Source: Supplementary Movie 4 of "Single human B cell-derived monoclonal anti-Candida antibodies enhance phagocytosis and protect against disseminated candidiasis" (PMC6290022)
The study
The authors clone antibody genes from single B cells of people who had recovered from Candida infection, make recombinant human IgG1 antibodies, and test what they bind and whether they affect how macrophages deal with the fungus.

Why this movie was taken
It is a control in a live phagocytosis assay. Live wild-type Candida albicans yeast cells (CAI4-CIp10), stained with FITC (green), were pre-incubated with a control IgG1 antibody, then added to J774.1 mouse macrophages at three yeast per macrophage. Macrophages carry LysoTracker Red, a dye for acidic compartments, shown in magenta; the grey background is the transmitted-light image. The authors take loss of FITC signal as a sign of complete engulfment. Single panel, spinning disk confocal, 37 °C, one image per minute; the movie covers the first 60 min. Scale bar 11 µm. The clock at top right is hard to read.

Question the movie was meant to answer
How do macrophages and yeast cells behave and interact over the first hour when the yeast carry only a control antibody treatment?

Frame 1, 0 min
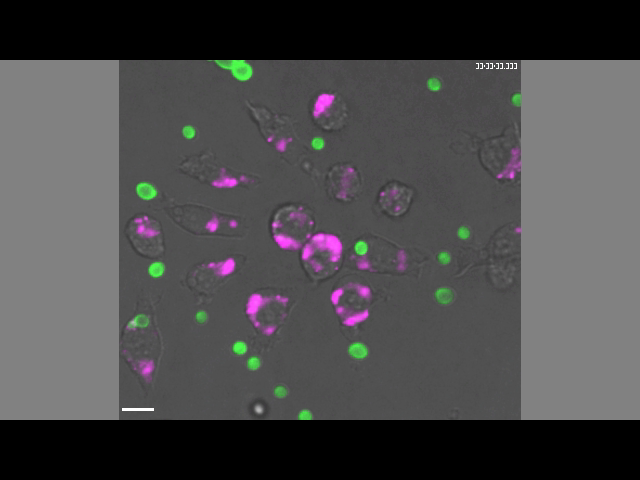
J774.1 macrophages are meeting live *Candida albicans* yeast, and most of the hunting is still to come. A macrophage normally crawls to a yeast, binds it, wraps actin-driven membrane around it and seals it into a phagosome, which then acidifies and fuses with lysosomes. If the control IgG1 does not bind the fungus, Fcγ receptors have little to grip, so uptake should rest mainly on receptors for wall sugars, such as dectin-1 for β-glucan and mannose-binding lectins. The movie therefore sets the baseline against which an opsonising antibody can be judged. The yeast are not passive: in other work, 37 °C promotes hyphal growth, which can make them harder to engulf.

At this point most yeast lie free between the macrophages, round to oval with FITC often strongest at the rim, as expected for wall labelling, and none shows a clear germ tube. Two already touch or overlie macrophages, one beside the central pair and one on the elongated cell at the lower left; both keep their FITC, so complete engulfment is not shown. The macrophages range from rounded to elongated with tapered extensions, suggesting that some are migrating. LysoTracker marks acidic compartments clustered to one side or around the probable nucleus, with none yet ringing a yeast.

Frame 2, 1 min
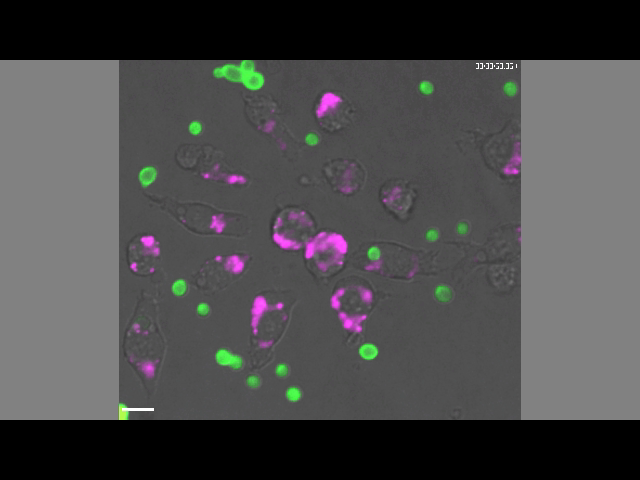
The elongated macrophage at the lower left has probably just sealed and begun acidifying a phagosome: its yeast went from a clear FITC ring to a faint outline within about a minute, so by the authors' criterion it is now fully engulfed. FITC dims at low pH, so proton pumping into a closed phagosome is the likely cause. Nearby yeast stay bright, which argues against bleaching, though a small focus shift could contribute. LysoTracker puncta sit against this yeast but do not ring it, so lysosome fusion is at most starting. This yeast was probably well into uptake at 0 min, and its loss shows that uptake does not need a Candida-specific opsonin.

The yeast on the macrophage beside the central pair keeps its FITC, so it is bound or only partly enclosed. Farther left, another macrophage's tapered process now reaches an oval yeast, probably a first contact. The free yeast shifted too, probably by drifting in the medium.

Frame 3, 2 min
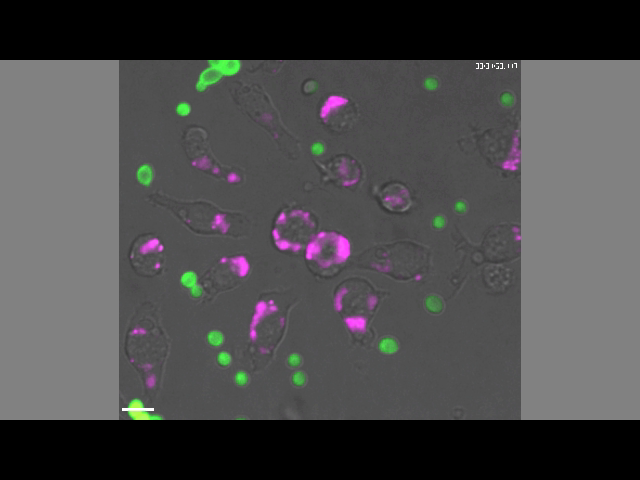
The macrophage beside the central pair has probably sealed in its yeast, the second likely engulfment in two minutes. The FITC is gone, yet a round, yeast-sized outline remains in the tapered end of the cell, which fits a cell inside an acidifying phagosome better than one that floated off. LysoTracker lies nearby without ringing it, so acidification probably precedes much lysosome fusion. One dim yeast near the top touches no macrophage, so FITC loss is convincing only when the yeast was bright before and its outline stays inside the cell.

New contacts are forming as well. Two yeast have come up against the ruffled end of a macrophage left of centre, away from its LysoTracker cluster, and both remain bright, so they are at most bound. A rounded macrophage above centre has pushed a pointed process toward a nearby yeast, perhaps actin-driven probing. The oval yeast at the far left now sits just off the process that seemed to touch it, so that contact did not hold.

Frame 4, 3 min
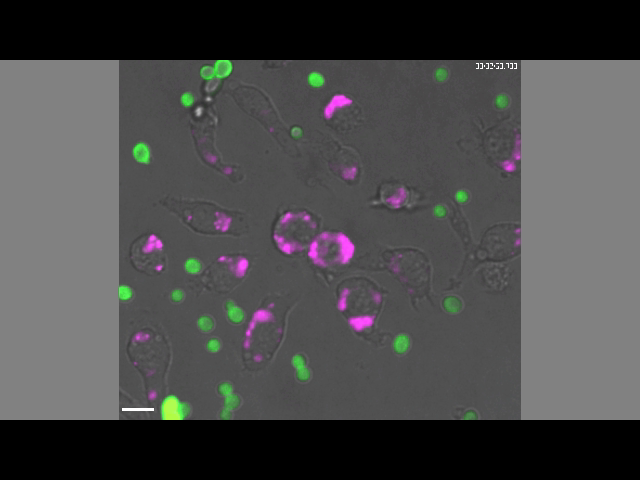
The macrophages are spending this minute mainly on reaching and probing, while one that has already eaten moves its lysosomes. In the lower-left macrophage, LysoTracker has drained from the cluster at the far end over the last two minutes and built up into a patch against the yeast that lost its FITC at 1 min. That fits lysosomes travelling to a new phagosome within about two minutes, although they lie to one side of it and do not yet ring it.

The clearest probing is by the upper-left macrophage: its rounded end has stretched up to a yeast cluster, and colourless, refractile bodies now lie where it meets the bright yeast. Some could be yeast that lost FITC after very fast engulfment, but ruffled membrane or unlabelled cells fit too, and none is clearly inside the macrophage, so I would not count an uptake.

The macrophage above centre has swapped its pointed process for a broad, thin sheet, probably actin-driven. A dim yeast now sits near that sheet, at the tip of the neighbouring elongated macrophage, but yeast move too far between frames to say that it dimmed there. At the right, a thickened arm reaches between two yeast that stay bright.

The paired yeast left of centre have separated, the smaller one leaving the ruffled end, so that earlier contact was not firm binding. Weak adhesion would fit an unopsonised surface, though drift could also separate them.

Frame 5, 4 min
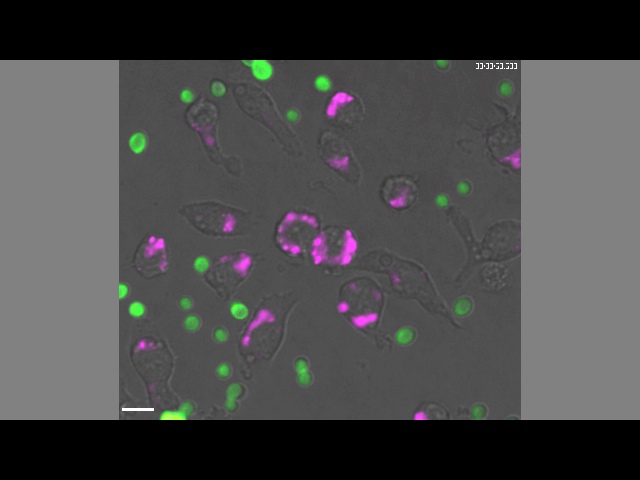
The macrophages are reshaping quickly, and contacts are changing without a convincing new uptake. The upper-left macrophage has pulled back from the yeast cluster and rounded up. Its refractile bodies are gone and no yeast-sized outline is clear inside, which favours ruffled membrane or passing unlabelled cells over very fast engulfment. The macrophage above centre has withdrawn most of its thin sheet, and the dim yeast beside it has moved off with its FITC intact, so that dimness was probably focus. Such extend-and-retract cycles fit actin-driven sampling.

Left of centre, a macrophage now meets a yeast at its edge and has replaced its ruffled end with a point aimed at the bright budding yeast below. All keep their FITC, so this is contact at most.

The macrophage beside the central pair is stretching a long process toward another yeast, while the round outline stays in its opposite end. That persistence supports the engulfment inferred at 2 min, and LysoTracker still does not ring it.

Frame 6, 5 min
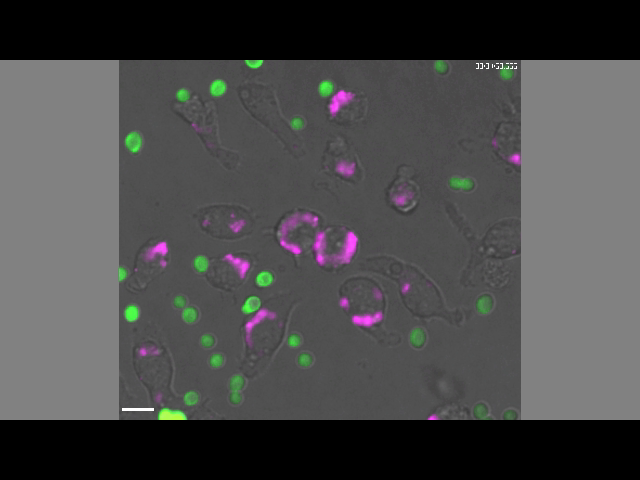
The macrophages are now turning some encounters into contacts, but none visibly completes an uptake. The yeast at the edge of the macrophage left of centre has stayed put while free neighbours drifted, so it is probably tethered, perhaps by lectin receptors such as dectin-1. Its FITC is undimmed and no cup is clear.

That macrophage has withdrawn the point aimed at the bright budding yeast, which now lies, mother and bud together, against the macrophage below. The LysoTracker band there is close to the contact, but it already lay on that side, so it need not be recruitment. The budding yeast's bright rim means it is not in a sealed, acidified compartment.

The upper-left macrophage has stretched out again to touch a yeast, and the far-left one has pushed a blunt lobe away from its lysosomes, both probably actin-driven. Beyond the central pair, the long process has shortened and its target yeast has drifted off, so that reach failed.

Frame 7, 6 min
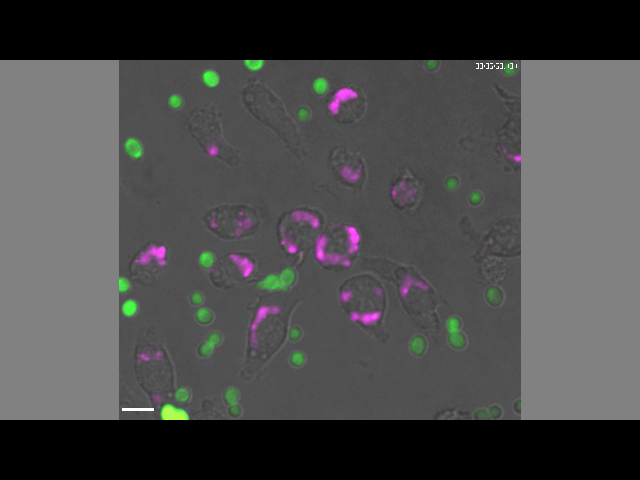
Several macrophages are converging on one small group of yeast, but none completes an uptake. The budding yeast has come off the macrophage below and now lies with a neighbouring yeast in a loose cluster, so the contact noted at 5 min was not firm. A pointed process from the macrophage left of centre reaches one end of the cluster, a thin process from the central pair points at the other, and the lower macrophage's broad front lies just beneath. Passive clustering or pulling by a process could have moved the yeast. They keep their FITC, and their weaker rims are probably a focus change.

The yeast at the other edge of the macrophage left of centre still touches it, strengthening the case for tethering; stable binding without a visible cup suggests adhesion alone is not enough here.

The upper-left macrophage has again retracted from its yeast, and the far-left one has withdrawn its lobe. Beside the central pair, LysoTracker has spread from a spot into a branched band that now lies against the phagosome formed by 2 min. It does not ring the yeast, but acidic vesicles reaching it about four minutes after FITC loss fits lysosome delivery following acidification; shortening of the cell could also have brought the two together.

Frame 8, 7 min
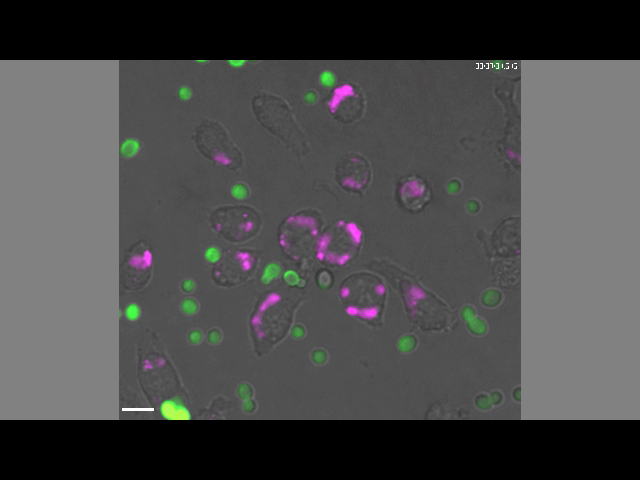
The yeast are growing as well as being hunted. As the small cluster separates, one yeast shows a crisp FITC rim around the mother and a small, nearly unlabelled bud. New wall laid down after staining carries little FITC, so this is probably post-labelling growth. The bud likely existed before this minute and was hidden by orientation. Its rounded shape does not yet show a germ tube.

Beneath the central pair, a yeast-sized, mostly colourless body has appeared with a trace of FITC at one edge. It could be a daughter cell or a partly quenched yeast, but it lies outside any clear macrophage outline, so I would not count an uptake. It makes unlabelled yeast more plausible for the refractile bodies at 3 min.

The macrophage left of centre has withdrawn its pointed process from the cluster yet keeps its other yeast, still bright, against its edge. That bond has outlasted several neighbouring contacts without visible engulfment. The upper-left macrophage has pulled in its tapered tail.

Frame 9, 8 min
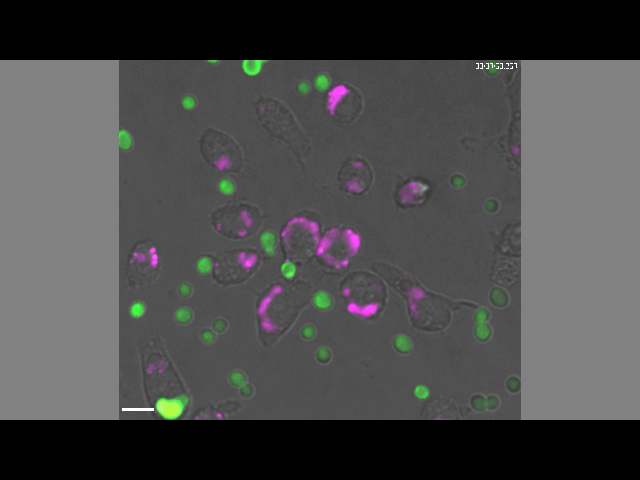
Macrophages are making new contacts, but none completes an uptake. The left cell of the central pair has drawn its lower end into a blunt taper with a bright yeast at its tip. This is probably the budding yeast from 7 min, with its bud now turned out of view, though identity is uncertain after such a move. A small LysoTracker punctum lies beside the contact, but the undimmed FITC argues against a sealed, acidified phagosome.

At the right, the elongated macrophage now has a thin process, nearly a cell width long, reaching a yeast pair. Since the pair has moved away from the cell, the process could be an actively extended probe or a membrane tether pulled out by adherent yeast.

The yeast on the macrophage left of centre stays bound and bright as its host shifts, again showing adhesion without rapid engulfment. The colourless body beneath the central pair is no longer recognisable, so drift or a focus change is likelier than uptake.

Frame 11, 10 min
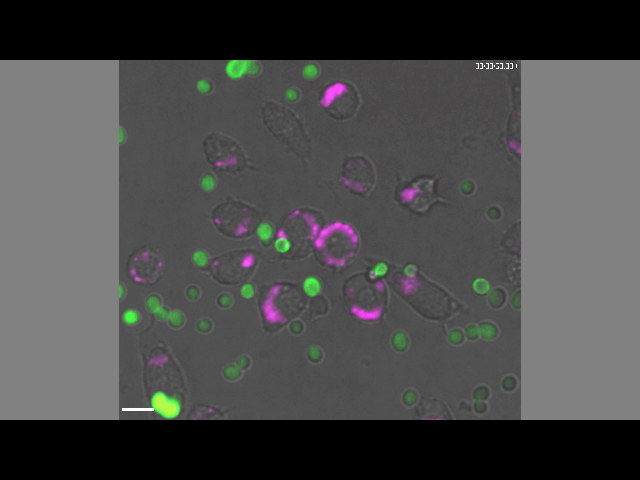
The left cell of the central pair is now engaging its yeast more closely, the best candidate for an uptake in progress. Over two minutes the yeast has gone from the tip of the cell's taper to overlapping its body, while the taper rounded up beneath it, as if actin-driven retraction drew the bound yeast in. LysoTracker vesicles lie beside it, but its crisp FITC rim argues against a sealed, acidified phagosome. It could still be riding on the surface or in an open cup.

The lower macrophage has replaced a pointed sheet with a rounded lobe beneath a bright yeast, perhaps the start of a cup. At the right, the elongated macrophage has withdrawn its thin process without bringing the yeast pair along, so that reach failed. A pale yeast has appeared at its other end; having arrived within the last minute, it may simply be out of focus rather than quenched.

The tethered yeast left of centre remains bound and bright.

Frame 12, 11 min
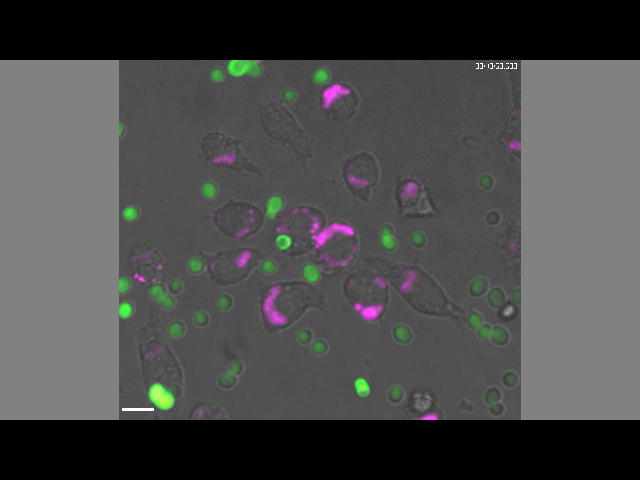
The left cell of the central pair keeps its yeast while free yeast move several micrometres, so binding is firm, but uptake has not visibly advanced. The yeast still lies inside the cell's outline with a crisp FITC rim, and the LysoTracker patch beside it has faded rather than gathered. It may be on the surface, in a cup, or sealed but not yet acidified.

The cup suggested for the lower macrophage now looks wrong: its lobe has become a tapered extension while the bright yeast has moved up off it, undimmed. At the right, the pale yeast has left the elongated macrophage; a FITC-bearing yeast nearby could be the same one, favouring focus over quenching. That macrophage now spreads a thin sheet at one end and reaches a yeast cluster with a lengthened process at the other, probably actin-driven probing.

In the right cell of the central pair, LysoTracker has shifted from a ring toward a cap facing its neighbour. With no yeast there, this probably reflects lysosome repositioning or cell rotation, not phagosome fusion.

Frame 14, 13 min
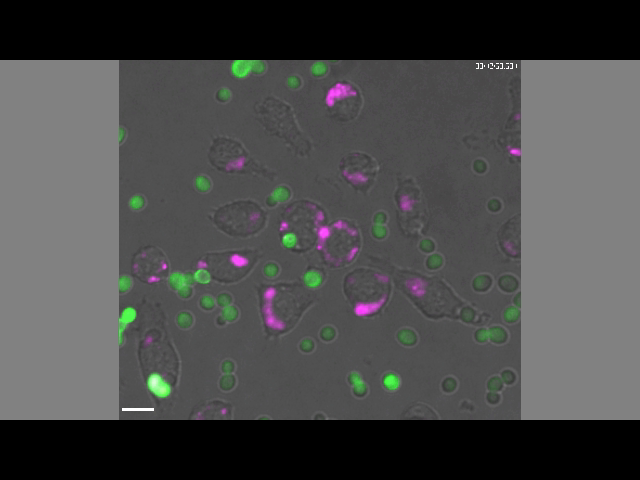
The elongated macrophage at the right has probably just engulfed a second yeast, so the reach toward the cluster at 11 min was productive. It is the same cell that took a yeast beside the central pair by 2 min and has since crept away. The new yeast first sat bright at the tip of the process. By 12 min it had left its two neighbours and moved toward the cell, and by 13 min it had dimmed to a faint outline inside the process, while the pair left behind kept their FITC. This fits process retraction followed by sealing and acidification, though defocus could mimic the dimming. LysoTracker stays at the other end of the cell, so lysosome fusion with the new phagosome is not evident.

The macrophage left of centre is finally responding to its tethered yeast. It pushed a lobe over one side of it, and a LysoTracker patch now lies in that lobe. This is probably a partial, actin-driven cup, but the crisp FITC rim shows no acidification yet.

The yeast on the left cell of the central pair remains bright, so its uptake has stalled or is slow. Below the macrophage left of centre, one free yeast has carried a small, unlabelled outgrowth since about 12 min, new wall made after staining that could be a bud or the start of a germ tube.

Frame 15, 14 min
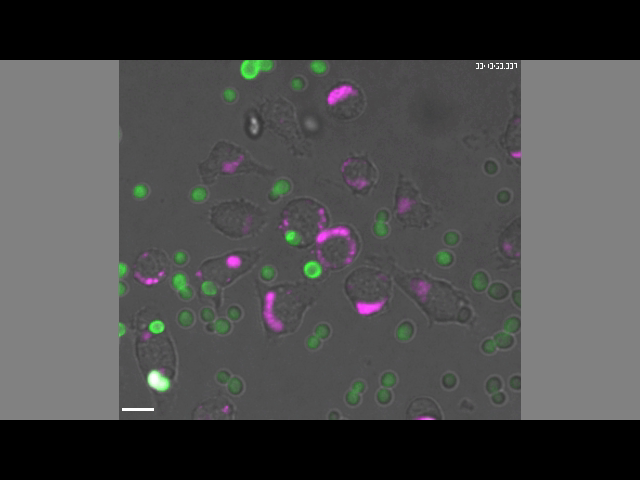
The elongated macrophage at the right has kept the yeast it drew in, strengthening the engulfment inferred at 13 min. The last faint FITC is gone, but a sharp yeast-sized outline remains in its end as the process shortens and the cell body spreads around it. Sealing and acidification explain this better than defocus. LysoTracker stays near the opposite end, so lysosome fusion still lags.

The macrophage left of centre is now wrapping its long-tethered yeast. The yeast has moved from the edge to beneath the cell body, and a new pointed extension runs down beside it, probably an actin-driven cup deepening. Its FITC rim has dimmed but remains visible; focus or early acidification could explain that, so complete uptake is not shown.

On the left cell of the central pair, FITC is now uneven across the yeast, perhaps because mother and bud rotated. A bright yeast has newly landed on the lower-left macrophage, still unquenched.

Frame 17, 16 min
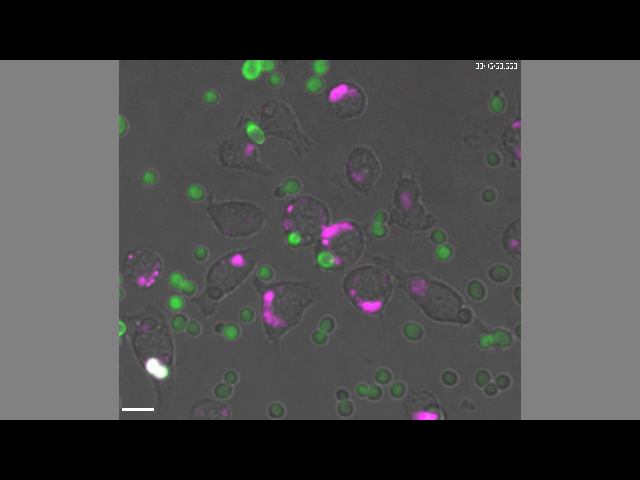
The macrophage left of centre has probably completed uptake of its long-tethered yeast. The FITC fell to a trace by 15 min and is now gone, while a sharp yeast-sized outline remains inside the cell and nearby free yeast stay labelled. That fits sealing and acidification, and suggests the dimming at 14 min was an early stage. The yeast stayed bound for about ten minutes but was wrapped and quenched within about three, so here starting the cup was probably the slow step. LysoTracker remains mostly at the opposite end, and the cell already spreads a new sheet beyond the phagosome.

The right cell of the central pair has acquired a yeast that now overlaps its body, with LysoTracker puncta beside it; its bright FITC argues against a sealed, acidified phagosome. The upper-left macrophage has stretched up to an oval, still-bright yeast. At the right, the elongated macrophage extends a process past its engulfed yeast toward another cluster.

The bright yeast on the lower-left macrophage probably detached: it left the cell within a minute, and a bright yeast appeared just outside at 15 min. The round outline still in that end of the cell, with LysoTracker beside it, was there at 12–13 min before the yeast landed, and is probably the phagosome made at 1 min.

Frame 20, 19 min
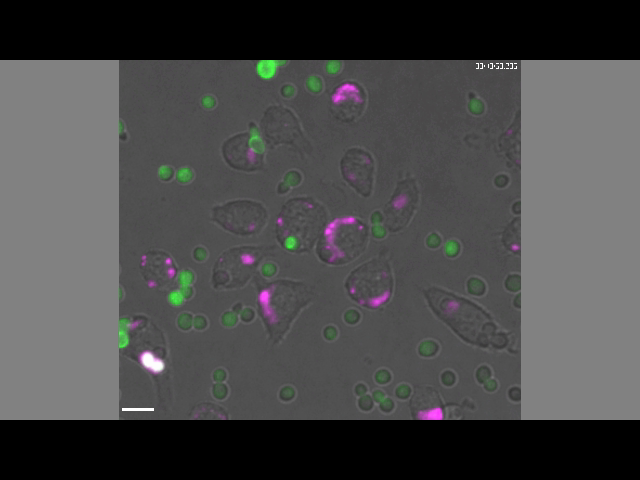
Uptake has accelerated, with two macrophages probably sealing in yeast. In the right cell of the central pair, the overlapping yeast lost nearly all its FITC within a minute, by 17 min, and has not reappeared. LysoTracker has extended from a cap into a C-shaped arc whose end flanks the colourless outline there, perhaps lysosomes moving to a new phagosome, but the arc also curves around the probable nucleus and no closed ring is visible.

The elongated macrophage at the right met the yeast pair with its process and has probably taken both members. One still showed FITC over the cell's end at 18 min; a minute later that end holds three colourless round outlines, as expected for its 13 min capture plus the pair. The phagosome from 2 min remains at the opposite end with LysoTracker against it. This one cell therefore probably carries four yeast, so earlier meals do not block the next.

The macrophage left of centre retains its phagosome, now with at most a faint LysoTracker tint, and has withdrawn its sheet. The yeast on the left central cell remains bright despite its long contact, so engulfment speed varies widely between encounters. The upper-left macrophage has rounded up while holding its oval, still-labelled yeast.

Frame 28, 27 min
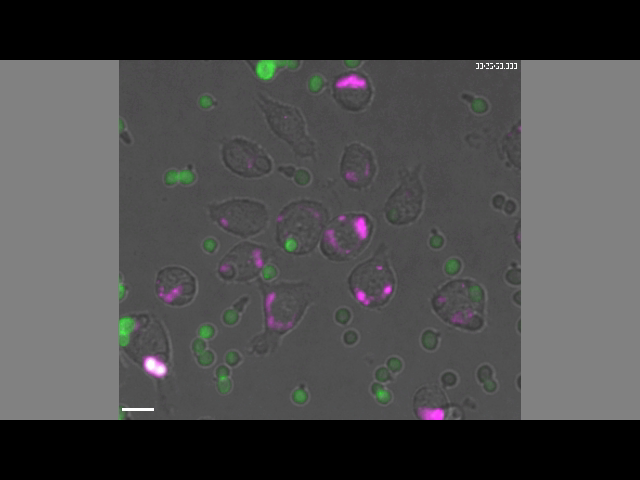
The macrophages are now eating in quick succession. The upper-left macrophage's oval yeast lost its crisp FITC rim, dimmed over about four minutes and remains as an outline inside, so it is probably sealed in and acidifying. The far-left macrophage drew a yeast pair onto its body at 23–25 min, and that FITC is now gone. A second pair was apparently split: the right central cell took one member, which faded by 25–26 min, while its elongated neighbour holds the other, dim but not fully quenched. The right-hand macrophage, now rounded, is the former elongated cell that already carries four yeast; another, dim yeast lies over it.

Lysosomes seem to turn toward some yeast before they are quenched. LysoTracker lay beside the pairs at the far-left and right central contacts while their FITC was still bright, from 19 and 21 min, then grew stronger after it was lost. Elsewhere it followed: it reached the new phagosomes in the right-hand cell about four minutes after their FITC went, and now tints the phagosome left of centre. Early polarisation and later delivery may both contribute. The left central cell's yeast still resists quenching.

Several free yeast carry lengthening, unlabelled projections. One that began as a small knob by 12 min is now a tapered tube, so these are probably germ tubes built from wall made after staining, and uptake is racing hyphal growth.

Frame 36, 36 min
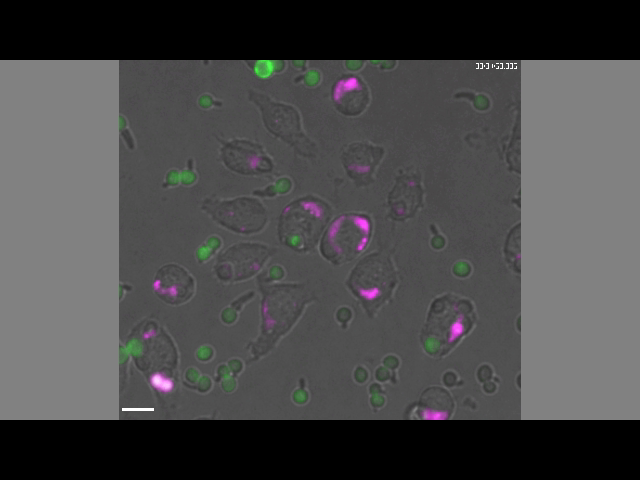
The yeast that have stayed free are now clearly becoming hyphae, confirming the germ tubes suspected at 27 min. Narrow, unlabelled tubes lengthen from several FITC-bearing mothers, by roughly 1.5–2.5 µm in nine minutes. That fits polarised, actin-guided wall growth at the tip, with the stained old wall left on the mother. No tube visibly pierces a macrophage.

Uptake continues too. The rounded right-hand macrophage lost the FITC of its dim yeast by about 29 min, and the LysoTracker already beside its phagosomes has condensed into one bright patch. A further, still-labelled yeast, which bore a small unlabelled bud or tube, has been drawn onto its opposite end within the last minute or two. The elongated cell above it also lost its last FITC, so both are probable engulfments. In the upper-left macrophage, LysoTracker began to build up beside the phagosome about three minutes after its FITC had gone and is still strong, supporting delayed lysosome delivery there. The phagosome left of centre brightened around 31–33 min, then faded; that cell's other vesicles faded too, so focus is likelier than neutralisation.

The left central cell's yeast looks dimmer but remains unquenched.

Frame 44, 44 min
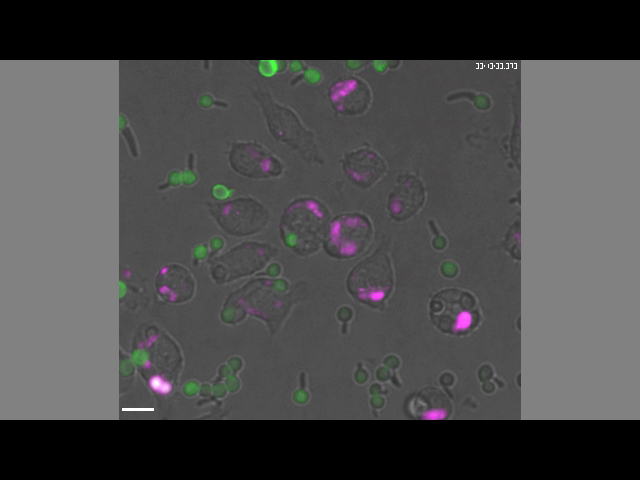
The right-hand macrophage has probably eaten again, perhaps its sixth yeast of the movie. The yeast drawn onto it at about 36 min was bright to about 40 min, apart from a brief dip that was likely focus, then dimmed and lost its FITC by 43 min. Several colourless yeast-sized outlines now sit inside the rounded cell beside a compact, intense LysoTracker patch, so earlier meals have not used up its capacity to acidify another phagosome.

Phagosomes also seem to be maturing in the elongated cell above it, where LysoTracker has strengthened into a yeast-sized spot, and in the upper-left macrophage, where it now overlaps the cargo.

The lower macrophage has spread sideways over a germ tube and reached its mother cell, while another yeast overlies its upper edge. Both keep FITC, so neither is shown as sealed in; wrapping a tube probably demands more membrane. Free germ tubes grew roughly 1.5–2 µm in eight minutes, a steady pace.

The left central cell's yeast has regained much of the FITC it lost around 37–39 min, so that dimming was probably focus or rotation.

